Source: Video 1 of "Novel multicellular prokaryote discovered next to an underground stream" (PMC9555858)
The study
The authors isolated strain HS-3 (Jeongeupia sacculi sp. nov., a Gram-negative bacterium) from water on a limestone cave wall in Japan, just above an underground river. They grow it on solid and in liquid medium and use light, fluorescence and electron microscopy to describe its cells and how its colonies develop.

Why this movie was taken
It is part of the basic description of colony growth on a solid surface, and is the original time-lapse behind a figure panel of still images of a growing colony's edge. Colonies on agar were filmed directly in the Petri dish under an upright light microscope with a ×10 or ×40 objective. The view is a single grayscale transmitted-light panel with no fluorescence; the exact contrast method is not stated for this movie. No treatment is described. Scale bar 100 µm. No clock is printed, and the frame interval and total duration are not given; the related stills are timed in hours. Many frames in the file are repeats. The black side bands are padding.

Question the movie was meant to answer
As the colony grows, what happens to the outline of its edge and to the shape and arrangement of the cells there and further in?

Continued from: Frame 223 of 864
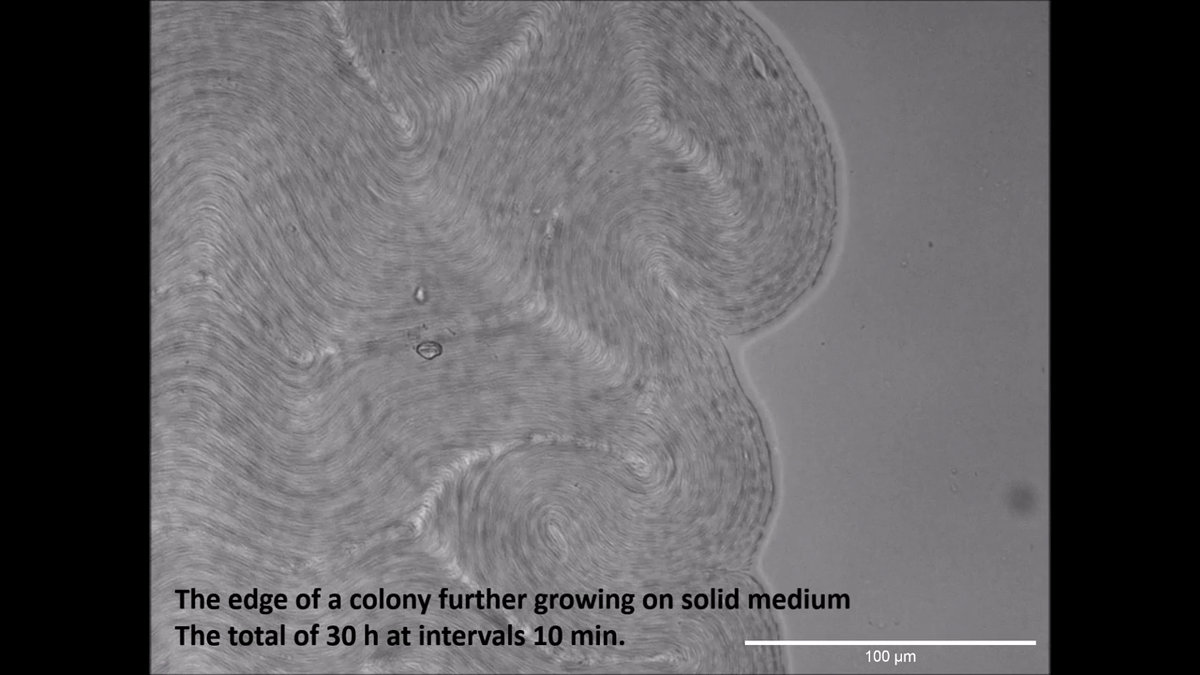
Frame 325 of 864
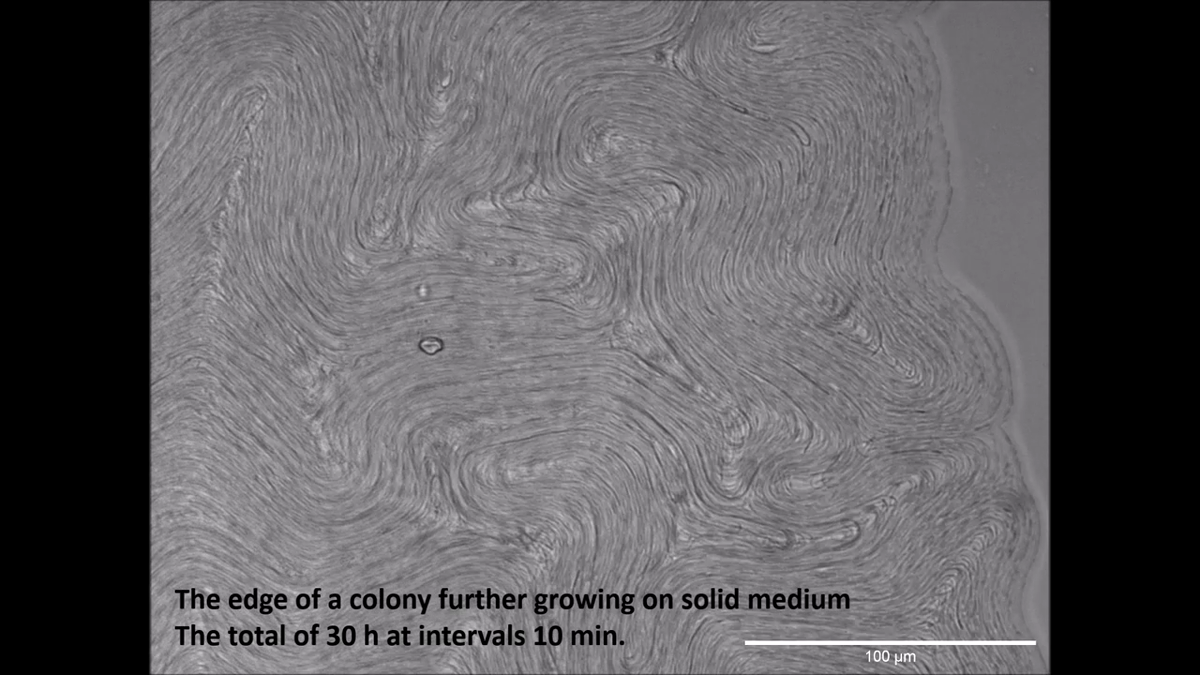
The colony is evening out its front while the crowded interior folds more intricately. Over probably about 3 h, the leading lobe slows almost to a stop after gaining roughly 40 µm, but the flank below gains about 80 µm and the dip between them about 90 µm. Their facing margins meet again, and the former laggard now leads. Expansion as a whole also slows: averaged along the visible margin, the front now gains about 3 µm per 10 min, against about 8 µm when the middle lobe grew fastest. Some growth may go into folding or thickening, or the cells may grow more slowly; height and growth rate are not visible.

The long diagonal ridge first sharpens and extends, then breaks into kinked segments joined by three-way junctions. Rows form hairpin bends, most tightly behind the closing dip, supporting the idea that closure seeds boundaries. The oval whorl flattens, and its centre shifts about 30 µm inward and sideways while the agar particles stay put, so the older interior is still rearranging. Confined elongation probably buckles the rows repeatedly. They look like long strands, partly through sharper focus, but cell ends remain unresolved. Near the slowed margin, rows still run parallel to the edge.

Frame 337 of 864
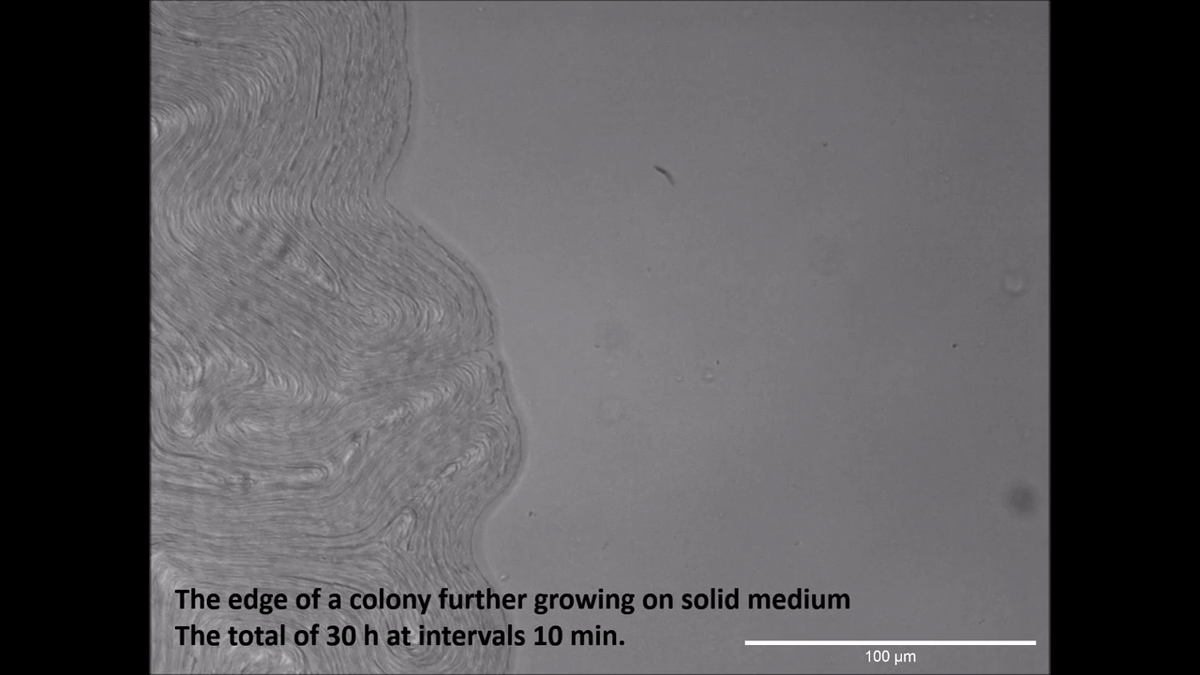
The colony still expands by pushing its cohesive outer band over bare agar, but growth along the front remains uneven. The field has been moved again, to open agar, yet an agar speck and the same folds can be recognised on both sides of the move, with no sign of a gap in growth. Over two steps, probably about 20 min, the two lower lobes gain roughly 10–11 µm while the slowed flank above gains only about 5 µm. The dip between the lower lobes moves outward at least as fast as they do and stays shallow, so the closed notch has not reopened.

Inside, outward displacement falls with depth: in one step the front of the lobes moves about 5 µm, the folded rows behind them about 3 µm, and the deepest folds only about 1 µm. This fits cells being carried outward by growth over a broad outer band while crowding or adhesion restrains older ones.

Cell rows from both lobes bend toward the dip, and a bright ridge extends to just behind it, further supporting closure as a source of orientation boundaries. The blurrier grain is a focus change, not lost alignment.

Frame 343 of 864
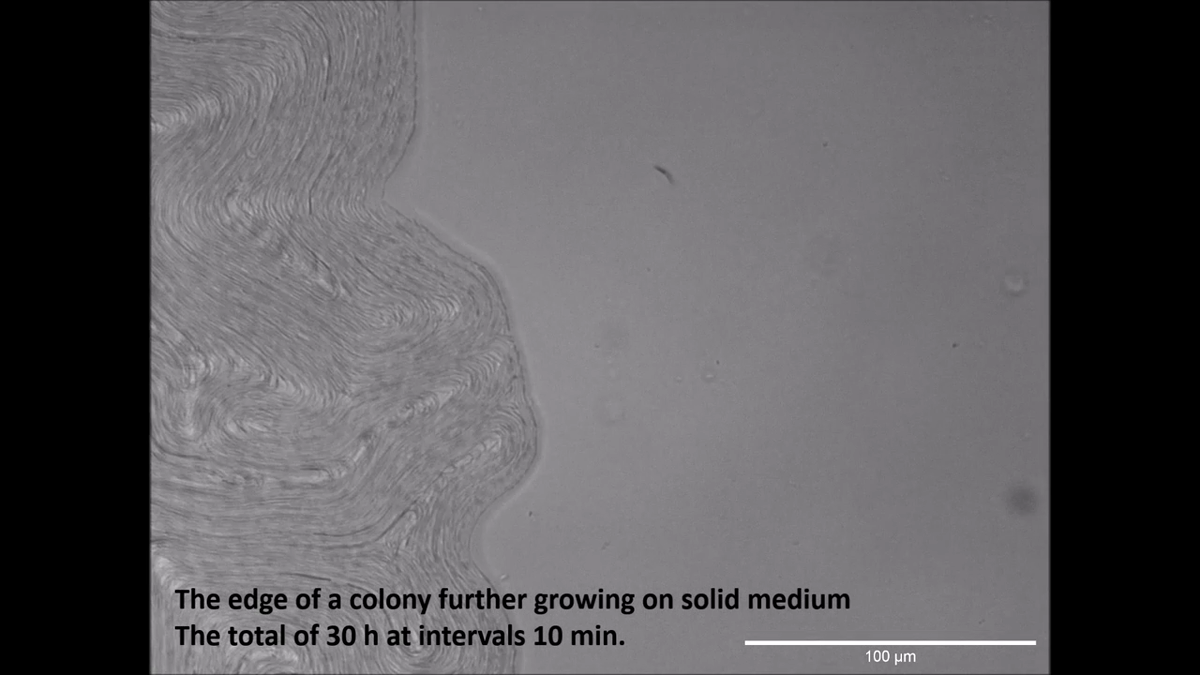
The colony adds one more growth step, probably about 10 min, with its two lower lobes again gaining roughly 5 µm and the slower flank above about 3 µm. The dip between the lower lobes advances with them and is now almost flat, so they are merging into one broad bulge. The larger notches on either side of this bulge hardly move outward and deepen as it passes them. Cell rows curve along both concave margins; cohesion between those rows, or weaker pushing from behind, might hold the notches back.

Inside, the hairpin bends near the front move outward about 5 µm and the diagonal ridge about 3 µm, repeating the decline with depth. The lower ridge sharpens into a chain of short, bright segments reaching the triangular defect, where the arch of rows that had separated them is less distinct. Confined growth may be joining these two misalignments, although a focus change exaggerates the clarity.

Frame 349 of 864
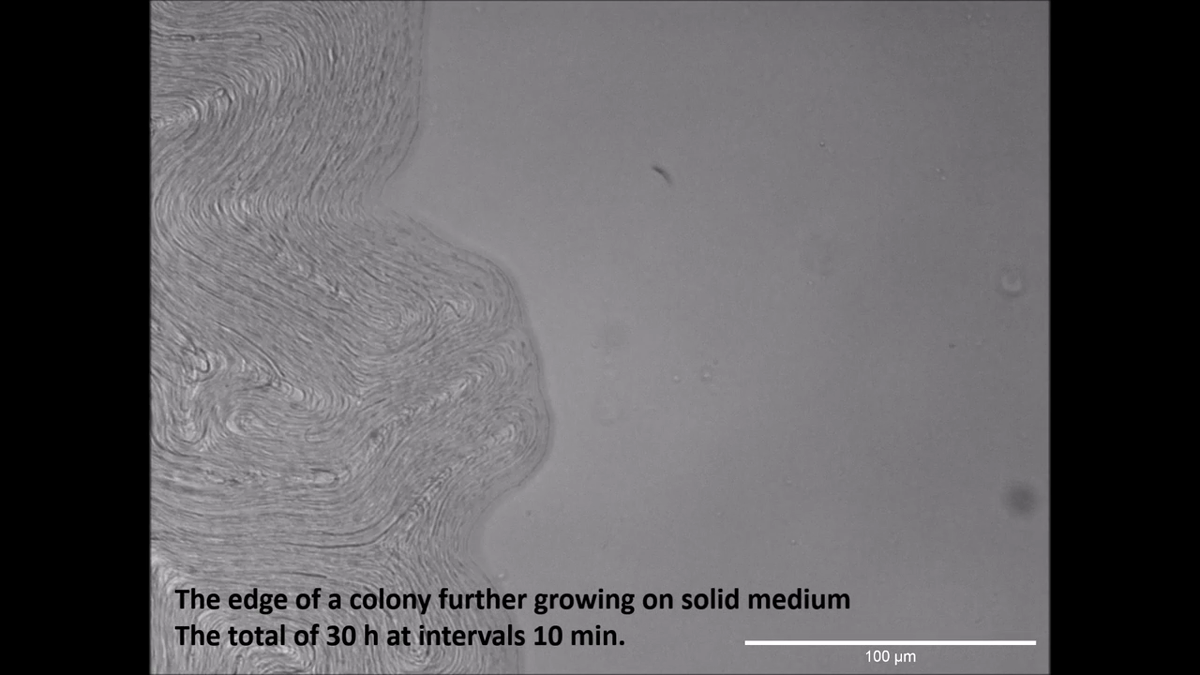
The colony advances by another step while its crowded interior both joins and severs lines of misalignment. Over probably about 10 min, the broad lower bulge gains roughly 5 µm and the slower flank about 3 µm, while the lower notch barely moves and deepens. Cell rows still wrap this concave margin without a break, so lateral cohesion may be helping to hold it back.

The triangular defect has narrowed, and a chain of short, steeply turned segments now runs through it from the lower ridge, strengthening the reading that these two misalignments are merging. By contrast, the elbow linking the diagonal ridge to the deeper horizontal one fades as smoothly curving rows fill it. A dark spot beside it moves outward about 3 µm, so uneven displacement probably stretches and realigns rows there. In the upper hairpin, a row now folds into a tight kink, consistent with continued buckling, although focus favours interior detail and height remains unresolved.

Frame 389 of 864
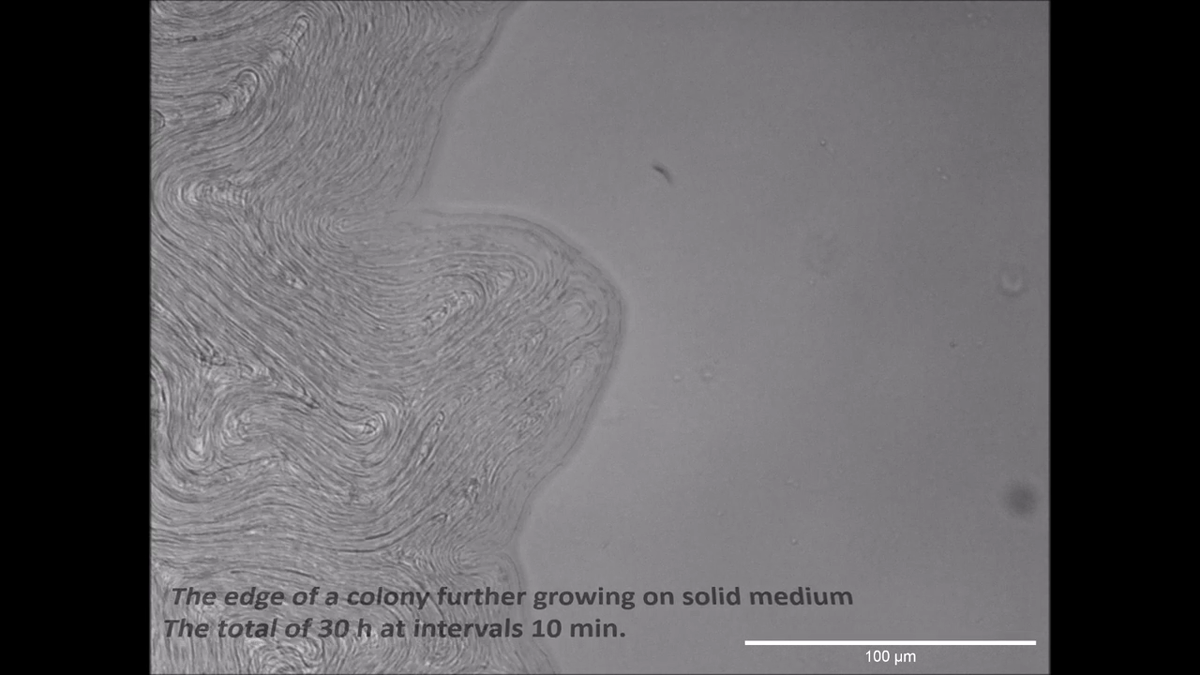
The colony now pushes hardest toward the upper side of the merged bulge, so a broad front becomes an asymmetric lobe, and the slowed flank above restarts at its far end. Over probably about an hour, the bulge's upper shoulder gains roughly 30–35 µm, while its lower side and the lower notch gain only about 10–12 µm. Beyond the upper notch, the far end of the flank gains a similar 30 µm or so, but the stretch beside the notch only about 8–9 µm, so a new dip opens within the flank and its earlier stall is ending. Unequal pushing probably shifts the leading points, and rows still curve around the margin without a break.

Inside the lobe, the diagonal ridge fades as rows straighten along it, leaving a rounded hairpin that travels outward with the leading tip. This outward flow may stretch and align the rows. Deeper in, rows fold into tighter U-bends, consistent with continued compression and buckling.

The chain below breaks into separate short segments, so its apparent merger with the triangular defect did not yield a lasting boundary. At the lower notch, the flank beneath swells against its neighbour, and rows bend sharply along a new line running inward from the junction, again supporting closure as a source of boundaries.

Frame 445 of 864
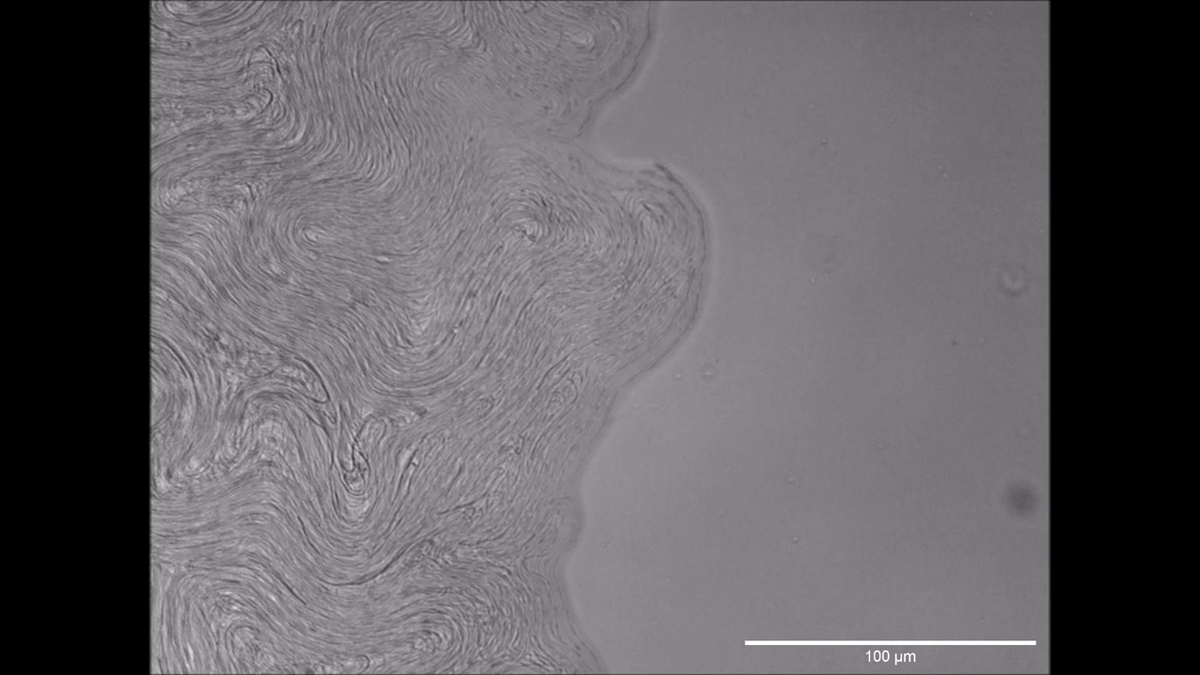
The restarted far end of the flank keeps its pace and, with the leading lobe, closes off the slower stretch between them. Over probably about 100 min it gains roughly 45–55 µm, against roughly 28 µm for the lobe's tip and 15–20 µm around the lower notch. The straight margin at the notch floor creeps only about 10 µm while the margins on either side swell toward each other, then the floor jumps outward by about 30 µm as they join, repeating the earlier closures. The lobe also reaches the dark agar particle at its upper side without splitting.

Deeper inside, a U-bend tightens into a narrow fold and shifts almost 20 µm, mostly along the line of the front, drawing the gently curved rows beside it into a deep V. Confined elongation probably drives this folding. Dark outlines now cross at the fold, and another hairpin nearby becomes loop-like; some cells may therefore be riding over neighbours, making local buckling out of the plane more plausible, though height remains unmeasured.

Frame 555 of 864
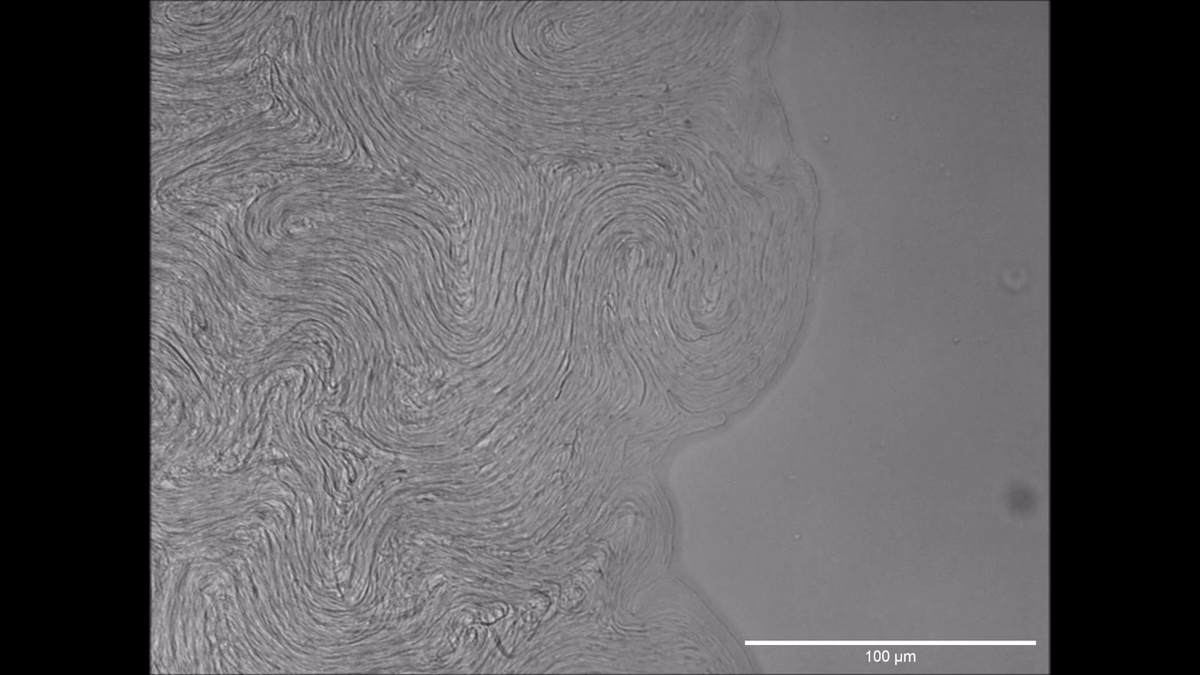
The colony's outer band is now folding like its older interior, while the leading lobe slows. Over probably about 3 h the lobe's tip gains roughly 37 µm, mostly in the first half, whereas the flank below gains 35–55 µm. The upper notch fills again, leaving a pale, outlined pocket behind the join, where the rows from the two margins may be trapped.

The lobe also swells sideways, creating a sharp corner with the lower flank. Rows there first bend tightly around the corner; as the margin moves past, the bend stays inside and grows into a broad arch. With the older V behind it and a U-bend ahead, it makes an S-shaped fold about 80 µm across. A sharp concave corner can therefore seed a fold before its margins close, and confined elongation probably enlarges it, perhaps absorbing growth that would otherwise advance the tip.

Farther back, crossing outlines appear in a new tangle behind the lower flank, again suggesting local overlap, though height is unresolved.

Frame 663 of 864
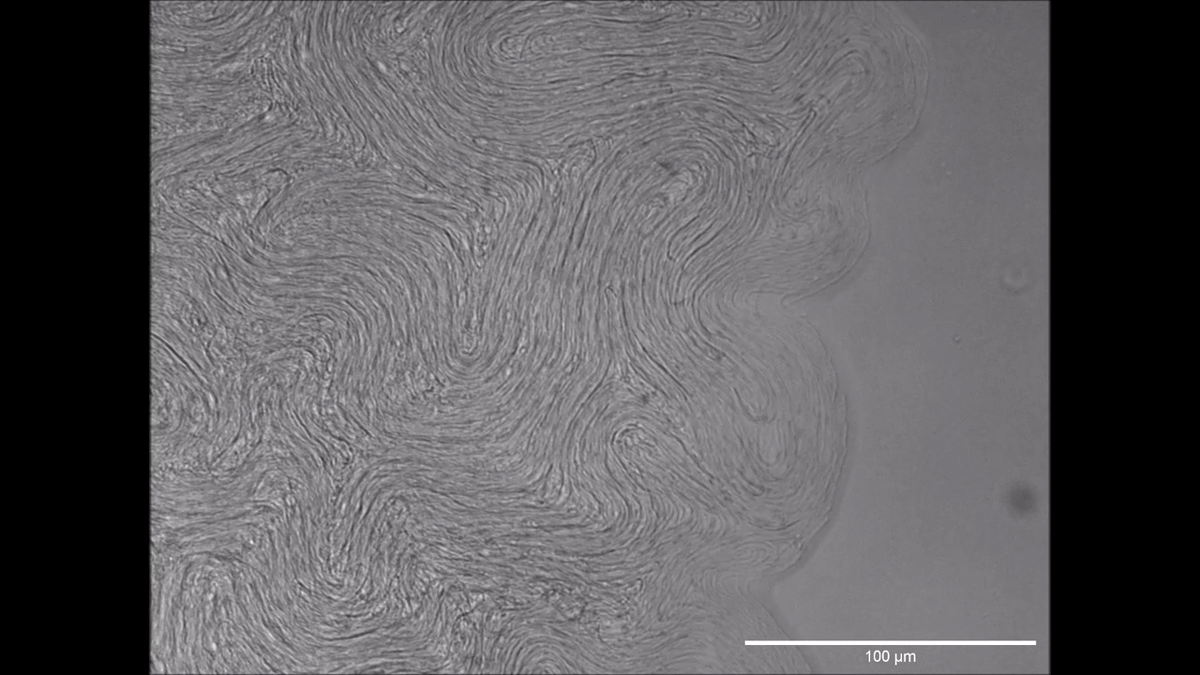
The leading lobe splits as its internal fold stretches. Over probably about 3 h, the lobe above gains roughly 50 µm and the lower flank about 45 µm, but a dip opens between them across the former front. Its floor first stalls, then retreats by roughly 10 µm as the lobes on either side swell, so notches can deepen by more than just lagging. A shallower dip above separates a smaller middle lobe, so the former front now carries three lobes.

The fold's arch and U-bend separate from roughly 35 to 90 µm apart as the rows joining them straighten and lengthen. The new lower lobe forms around the displaced U-bend, while rows bow inward at the dip. Confined elongation is probably buckling the margin-parallel rows outward at the lobe and inward at the dip, linking folding to edge shape.

A narrow hairpin slides along the lobe's lower margin, suggesting long, flexible cells or chains. Behind the advancing concave corner, another bend tightens into a whorl, further supporting corners as fold-forming sites. Deeper rows shift much less.

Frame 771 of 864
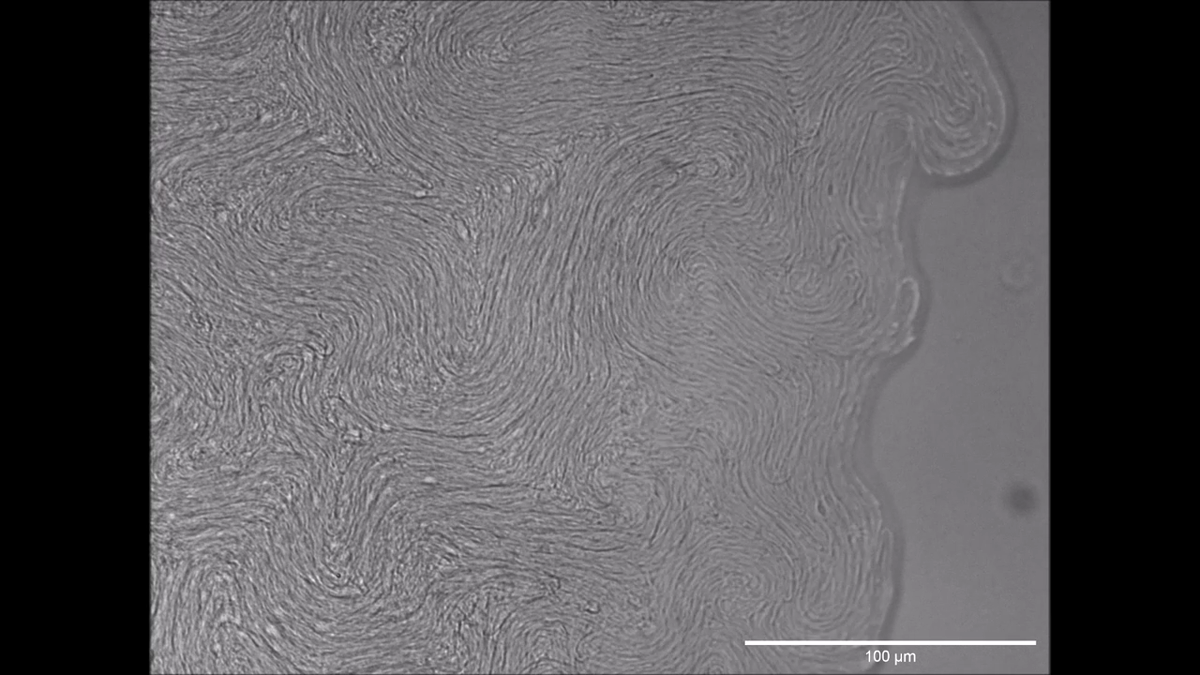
The colony first closes its new dip, then buckles its flattened front, probably over 3 h. Early on, the dip fills as its lobes swell together, leaving a nearly straight margin with rows parallel behind it. The inward bend of rows stays deep and tightens into a rounded whorl, again supporting closure as a source of misalignment.

That straight front then nearly stalls at its middle while its rows turn sinuous and the margin becomes wavy to match. Beside the stalled stretch a narrow hairpin grows along the edge to about 25 µm, its tip sliding past the older margin, and a similar one lies along the lower lobe; both look like margin strands folded back on themselves. Waves arising where advance has stopped suggest that elongating strands buckle when held end to end, probably because the cells form long filaments or chains. In chain-forming Bacillus subtilis, growth against agar friction buckles chains locally in this way (PMC6533293), though forces are not measured here.

Above, the lobe gains about 30 µm, about half of it in the last hour, and curls sideways into a hook around a hairpin of rows, overhanging a sharp corner. The older whorl behind the lower lobe loosens, so folds also dissolve. The rim's stronger outline could mean a steeper edge, but focus also changed.

